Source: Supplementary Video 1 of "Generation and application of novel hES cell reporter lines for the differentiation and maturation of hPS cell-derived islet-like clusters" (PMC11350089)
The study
The authors use CRISPR-Cas9 to insert fluorescent reporters into hormone and maturation genes of H1 human embryonic stem cells, differentiate the lines into islet-like clusters (SC-islets), and test whether the reporters can be used to follow differentiation, maturation and function in live cells.

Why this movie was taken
It is part of the test of the INS-GCaMP6 line, in which the calcium sensor GCaMP6 (green, cytoplasmic, brighter when calcium rises) is expressed from the insulin gene. One SC-islet, held in a fibrin gel, is perfused on a confocal microscope with a 20x objective. The printed label gives the solution: "3mM" is resting glucose; "KCl" is the depolarizing solution, given in the methods as 16.7 mM glucose + 60 mM KCl (one figure legend says 2.8 mM glucose and 30 mM KCl). From the text this appears to be the control differentiation, without the N21 supplement. Single panel, 61 frames. Images were taken at 0.2 frames/s (z-stack) or 2 frames/s (single plane); which applies here is not stated, and no clock is printed. Scale bar 50 µm.

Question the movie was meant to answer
Does the GCaMP6 signal of cells in the SC-islet change when the solution is switched, and if so, in which cells and when?

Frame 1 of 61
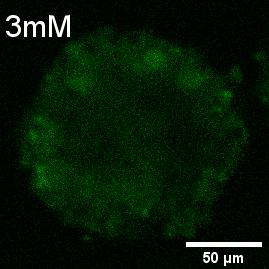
This SC-islet, about 150 µm across, is a ball of stem-cell-derived endocrine cells in which only cells that have switched on the insulin gene make GCaMP6, so the sensor marks the beta-like cells while reporting their cytosolic calcium. In mature beta cells, glucose metabolism raises ATP and closes K-ATP channels; the membrane then depolarizes, voltage-gated calcium channels open, and the calcium that enters triggers exocytosis of insulin granules. At low glucose, K-ATP channels stay largely open and hold the cell hyperpolarized. High external potassium skips the metabolic steps: it shifts the potassium equilibrium potential and depolarizes the membrane directly. The coming KCl step therefore asks mainly whether these cells have working calcium channels and a responsive sensor, not whether they sense glucose.

At 3 mM glucose the cluster looks largely at rest, with GCaMP6 dim throughout and only modestly brighter in cells or small groups near the periphery. Those brighter patches could be cells with higher resting calcium or spontaneous activity, or simply cells expressing more insulin and thus more sensor; one frame cannot separate these. The dim centre may hold fewer insulin-expressing cells, though light loss deep in the tissue could contribute.

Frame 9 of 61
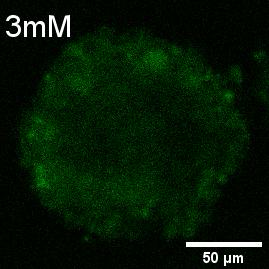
The beta-like cells stay at rest through this stretch of 3 mM glucose. GCaMP6 remains dim, and the same peripheral patches stay brightest. One patch at the cluster edge brightens briefly and then returns, but the tissue shifts slightly at the same moment, so this cannot be counted as a calcium transient.

The steadiness of these patches weakens the idea that they are bursts of spontaneous activity. It fits better with lasting differences between cells, either in how much sensor they make from the insulin gene or in their resting calcium, which this sensor alone cannot separate. No rise spreads from cell to cell or appears across the cluster together, as expected if open K-ATP channels are probably keeping most cells hyperpolarized. Brief spikes between frames could be missed, since the frame interval is unknown. The cluster therefore provides a fairly flat baseline for judging the KCl response.

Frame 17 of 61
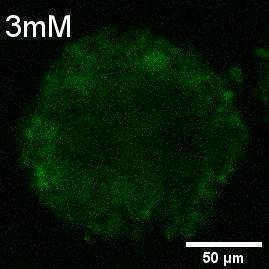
A small group of beta-like cells probably fires a spontaneous calcium transient while the cluster is still at 3 mM glucose. GCaMP6 begins to rise there at frame 11, is about 1.6 times its resting level at 12 and 13, falls at 14 and is back to baseline by 15. The patch lies between the dim core and the cluster edge and is about 20–25 µm long, so likely a few cells. Most other patches hold steady, which argues against a focus shift. One group at the cluster edge brightens by roughly a fifth at frame 10 and sinks back by 17, and that weaker change could be calcium or slight movement.

Such a transient could come from brief membrane depolarization opening calcium channels, or from release by the endoplasmic reticulum; GCaMP6 cannot distinguish these. In other SC-islets a subset of cells shows calcium oscillations at low glucose, and immature ones release excess insulin that a K-ATP opener suppresses (PMC9287162), so incomplete K-ATP control is possible. The event does not spread. That need not mean weak coupling, because at low glucose gap junctions carry hyperpolarizing current from quiet neighbours (PMC9506623). The baseline is thus mostly steady, with at least one clear local event.

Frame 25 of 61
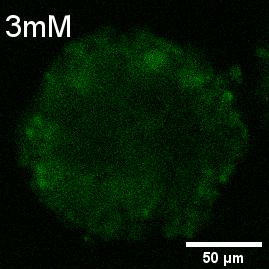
The beta-like cells remain mostly at rest in 3 mM glucose, with no sustained or cluster-wide calcium rise. One small group near the cluster edge flickers: its GCaMP6 is dim at frame 17, stronger at 18, weak at 20, stronger again at 21 and 22, lower at 23 and 24 and up at 25, swinging by about a quarter each time. A brighter group about 25 µm away varies by only a few percent, so dimming of the whole image is not the cause. Weak, repeated calcium activity in a few cells is possible, but slight local tissue movement through the focal plane could also produce it, so I would not count these as separate transients.

The steady group beside it again fits a lasting difference in sensor amount or resting calcium. If the flicker is calcium, it stays local; quiet, hyperpolarized neighbours may be holding it in check as much as weak coupling would. A convincing KCl response will have to exceed this local variation in size, extent or duration.

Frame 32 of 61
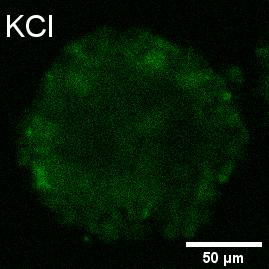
Most beta-like cells have not yet responded to KCl, but a group deep in the cluster may be starting to. The label changes at frame 31, and through frame 32 the peripheral groups stay at their 3 mM glucose level, with differences among edge cells no larger than the earlier flicker. At frame 32, however, GCaMP6 rises by about a third in a patch roughly 15 µm across near the cluster centre, a wider change than any seen in one frame at rest. It could be the first sign of depolarization or a spontaneous transient that happens to fall here; one frame cannot tell.

Once potassium rises at the membrane, depolarization should follow almost at once, and calcium entry through voltage-gated channels should brighten the sensor within about a second. The wait elsewhere is therefore more likely in delivery: the solution must probably clear the perfusion line, then diffuse through the fibrin and between the cells. Two frames could span only a second or so, or several seconds. If delivery were limiting, outer cells should brighten first, and a deep first responder does not fit that simply.

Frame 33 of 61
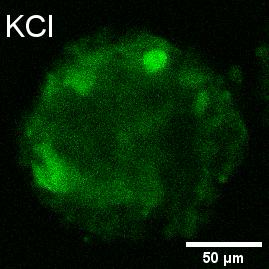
Beta-like cells through much of the cluster now respond to KCl together. Within one frame GCaMP6 rises about 2.7-fold in a compact group about 15 µm across, probably one or two cells, and nearly threefold in a larger group about 30 µm long at the opposite edge. A second group about 50 µm from the compact one more than doubles, and the deeper band and the core rise by about three quarters. About half of the cluster's area is now at least 1.5 times its resting level, far beyond the earlier flicker. Potassium has probably reached these cells and depolarized them, letting calcium in through voltage-gated channels. The solution may also carry high glucose, but such an abrupt onset fits direct depolarization better.

The outermost 5–10 µm barely changes, so potassium arriving from outside is not setting who responds. Resting brightness does not predict it either: the compact group was bright at rest, but the opposite-edge rise is strongest just inside the resting bright strip, and a small dim patch elsewhere rises 2.7-fold. The rim cells may lack working calcium channels, or be cells with little sensor whose resting light is mostly autofluorescence.

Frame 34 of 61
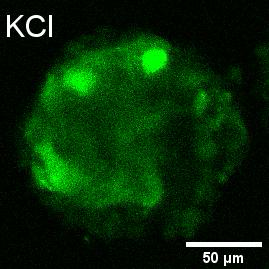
The KCl response is still building in the beta-like cells that began to respond one frame earlier. The second group, which had already more than doubled at frame 33, now reaches nearly four times its resting GCaMP6. The compact group rises to the display ceiling, so any additional rise there is hidden. The large group at the opposite edge reaches nearly fourfold along its inner part, while its outer strip holds at about twofold. The deeper band strengthens, most at its inner end.

The core is dim in absolute terms but has also more than doubled, about the same proportional rise as the band. Light spreading sideways from bright groups is an unlikely source, because rim cells about 20 µm from the band do not brighten; light from responding cells above or below could still contribute. Tissue between the compact and second groups also rises about 2.5-fold. The response thus grows in parallel through most of the interior, with no wave travelling from one group to another, as expected if potassium depolarizes each cell directly. Calcium entry is probably still ahead of the pumps that clear it. The outermost layer remains nearly unchanged.

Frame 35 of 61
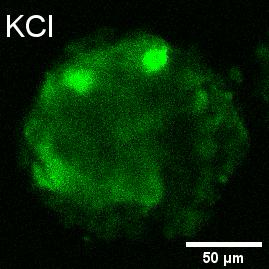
The KCl response is just past its peak, and many beta-like cells are already losing calcium. Averaged over the cluster, GCaMP6 has lost about a sixth of its rise since frame 34. The large group at the opposite edge falls most, losing a quarter to a third of its rise along the inner part and about a fifth in its outer strip. The deeper band loses about a quarter and the core about a seventh. The second group still holds its peak, and the compact group remains near the display ceiling, where a small fall would be hidden.

No new group switches on. Under maintained depolarization, some voltage-gated calcium channels have probably begun to inactivate, so pumps in the plasma membrane and endoplasmic reticulum now outpace entry in many cells, while entry and removal are still about equal in the second group. Because separate groups fall in the same frame, local movement is a poor explanation. Different rates of fall could reflect differences in channel number, inactivation or clearance. The rim cells still barely respond, so late delivery of potassium looks less likely as the reason.

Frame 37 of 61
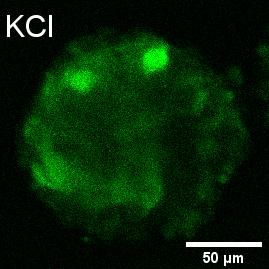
The responding beta-like cells keep losing calcium while KCl is still labelled as flowing, so removal now exceeds entry in nearly all of them. By frame 37 the large group at the opposite edge has lost close to half of its GCaMP6 rise, the core about two fifths and the deeper band about a third. The second group, which held its peak longest, now falls stepwise and has lost about a fifth. The compact group stays brightest but is coming off the display ceiling, so its true fall may be larger than it looks.

Under steady depolarization, voltage-gated calcium channels inactivate, partly through the calcium they admit, while membrane pumps and endoplasmic reticulum uptake keep clearing it; inactivation of the calcium current during long depolarizations is measured in insulin-secreting INS-1 cells (PMC4126658). In other beta-cell preparations KCl often gives such a peak followed by a lower plateau. Separate groups fade together here, and another cluster in the paper's second movie fades along nearly the same course after its own KCl peak, so a common cell response fits better than local movement or focus drift. Bleaching is probably minor, because the signal held flat through 30 frames at rest.

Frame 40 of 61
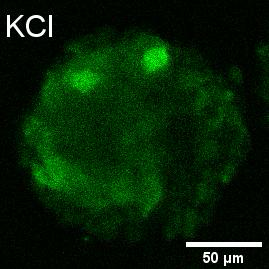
The responding beta-like cells are still shedding calcium under KCl, but more slowly and not all alike. The compact group now drops clearly below the display ceiling, so its fall can at last be followed: by frame 40 it keeps about two thirds of its rise, and the second group about three fifths. The large group at the opposite edge, which fell first, changes least over these frames and keeps about half. The deeper band keeps a little over half and the core a little over two fifths, both still falling slowly. A whole-image focus change or bleaching should dim all groups by a similar fraction, so this difference fits variation between cells better, though local tissue movement remains possible.

Entry through channels that have not inactivated probably now nearly matches clearance in the large edge group, the start of a possible plateau; the compact and second groups have not reached one. Most outermost cells remain dim nine frames after the label change, which favours lasting differences in calcium channels, sensor amount or cell type over late delivery.

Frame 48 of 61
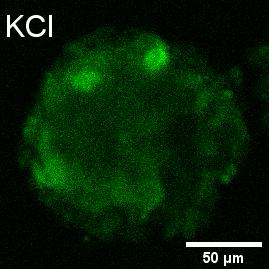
The responding beta-like cells reach a plateau under KCl, with calcium entry and clearance now close to balance. GCaMP6 falls until about frame 44 and then barely changes through frame 48. The compact and second groups and the deeper band hold roughly half of their peak rise, and the core and the large edge group about two fifths or less. The compact group remains the brightest. The plateau is probably maintained by calcium channels that resist inactivation while pumps keep working. Bleaching can explain little of the earlier fall, because the signal had stayed flat through 30 frames at rest and the weakly responding rim does not fade.

The compact group also becomes slightly narrower, its inner side fading more than its outer side. If it contains two cells, one may be clearing calcium faster, but the large group at the opposite edge changes outline too, so slight tissue movement is at least as likely.

No new group switches on and no oscillations stand out, as expected if potassium clamps the membrane depolarized. The persistently dim rim cells further weaken late delivery as the explanation.

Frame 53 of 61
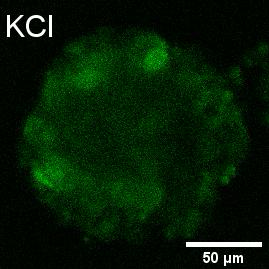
The responding beta-like cells hold their plateau through frame 51, then lose calcium together. GCaMP6 slips slightly at frame 52 and drops abruptly at 53, when the compact group, second group, deeper band and core each lose about half of the rise they had kept on the plateau, and the inner part of the large edge group about a third. That group's outer strip falls less and stays bright.

The weakly responding rim cells keep almost the same brightness and position, so movement of the tissue through the focal plane cannot explain so wide a fall, although small local shifts are possible. Gradual channel inactivation should not drop separate groups in one or two frames either. Calcium channels closing as membranes repolarize, with pumps then clearing the calcium, fits best. In the paper's second movie, another cluster starts falling from its own plateau within about a frame of this one, which points to a scheduled change of solution rather than anything local. Potassium is therefore probably washing out, although the label still reads KCl.

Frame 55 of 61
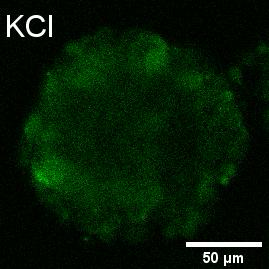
The beta-like cells that responded to KCl return almost to resting calcium, so clearance by membrane pumps and the endoplasmic reticulum now far exceeds entry. From frame 53 to 55 GCaMP6 falls step by step in the compact group, the second group, which becomes a faint haze, the deeper band and the core; all four keep at most about a twentieth of their peak rise. Such a complete, shared fall fits membrane repolarization closing calcium channels throughout the cluster. The cluster in the paper's second movie falls over the same frames, so potassium washout remains the best explanation, though the label still reads KCl.

The large group at the opposite edge is the exception. Its outer strip is still about 1.7 times its own resting level and its inner part about 1.6 times, so abundant sensor alone cannot explain it. These cells may be clearing calcium more slowly or staying depolarized; a small local shift that brings more of the group into the focal plane is also possible. The patch beyond the compact group that flickered at rest recovers slightly at frame 55, only to about its usual resting brightness.

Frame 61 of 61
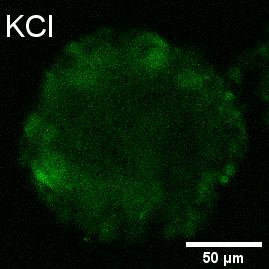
The beta-like cells come down to nearly resting calcium, but a small shared rebound interrupts the end of the movie. Around frames 57 to 59 GCaMP6 rises again in the compact group, the second group, the core and a small inner patch on the other side, then slips back by frame 61. Averaged over the cluster it climbs from about a tenth to a fifth of the KCl peak and returns. The cluster in the paper's second movie shows a rebound of about the same size in the same frames, so a common change in the perfusate, perhaps a brief return of depolarizing solution, is more likely than focus drift or local activity. Nothing in the movie reports the solution itself.

Most groups end within about a tenth of their resting level. The large edge group stays the brightest, and its strip is still about 1.7 times its resting level, so it may keep calcium raised, unless a slight local shift has brought more of it into the plane. The experiment therefore shows KCl-evoked calcium rises through much of the cluster's interior, consistent with working voltage-gated channels. It does not show that these cells sense glucose, or that the weakly responding rim cells lack channels.

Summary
In this SC-islet, the cells that express insulin make GCaMP6, so they report their own cytosolic calcium. At 3 mM glucose (frames 1–30) most stay dim, probably held hyperpolarized by open K-ATP channels. One small group gives a probable spontaneous transient at frames 11–14. The label changes to KCl at frame 31. A patch deep in the cluster may begin to rise at 32; calcium then rises abruptly through much of the interior at 33 and peaks at 34. Depolarization by potassium, opening voltage-gated calcium channels, explains this best. Calcium falls from frame 35 and settles by about frame 44 on a plateau at roughly 40–50% of the peak rise, as expected if channels partly inactivate while pumps and the endoplasmic reticulum clear calcium. From frames 52–53 the responders drop together and are near rest by 55, apart from one edge group and a small shared rebound around frames 57–59. Another cluster, in the paper's second movie, falls and rebounds in nearly the same frames, so a change of solution, probably potassium washout, is likely although the label still reads KCl. The frame interval is unknown, so durations in seconds cannot be given.

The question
Yes, for the switch to KCl. Apart from one deep patch at frame 32, GCaMP6 is unchanged at frames 31–32; it rises at 33–34, declines from 35, holds a plateau at about 44–51 and falls at 52–55. The strongest responders are a compact group just inside the periphery, a second group about 50 µm away and the inner part of a large group at the opposite edge, which reach more than three times their resting level. A deeper band and the core are dimmer but more than double, while the outermost 5–10 µm changes little. Single cells cannot be resolved, resting brightness mixes calcium, sensor amount and perhaps autofluorescence, and light from above or below may add to the core signal. The result fits working calcium channels in many beta-like cells, but does not test glucose sensing, because no high-glucose step without KCl is shown.

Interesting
First, the two clusters share the timing of their decline, late fall and small rebound, although the second begins to rise strongly one frame earlier or less. Perfusion may therefore set much of the apparent time course. I am fairly sure of the match, not of the cause, and do not know whether the clusters were recorded together. A dye in the perfusate and an independent clock would test it.

Second, a few cells probably fire at 3 mM glucose without recruiting neighbours (frames 11–14), which could mean incomplete K-ATP control. Other SC-islets contain cells that oscillate at low glucose (PMC9287162). Lack of spread need not mean weak coupling, because quiet coupled neighbours can restrain an active cell (PMC9506623). Confidence is moderate, from one event. Diazoxide, a calcium-channel blocker and dye-transfer tests would help.

Third, the rim barely responds while cells just inside it respond strongly, and one edge group stays about 1.7 times its resting level to the end. The rim may hold non-beta, immature or damaged cells, and the edge group may clear calcium slowly or have shifted slightly in the plane. I am sure of the pattern, not the reason. Ionomycin calibration, a calcium-independent second fluorophore and staining the same cluster for insulin, glucagon and calcium channels would separate these.

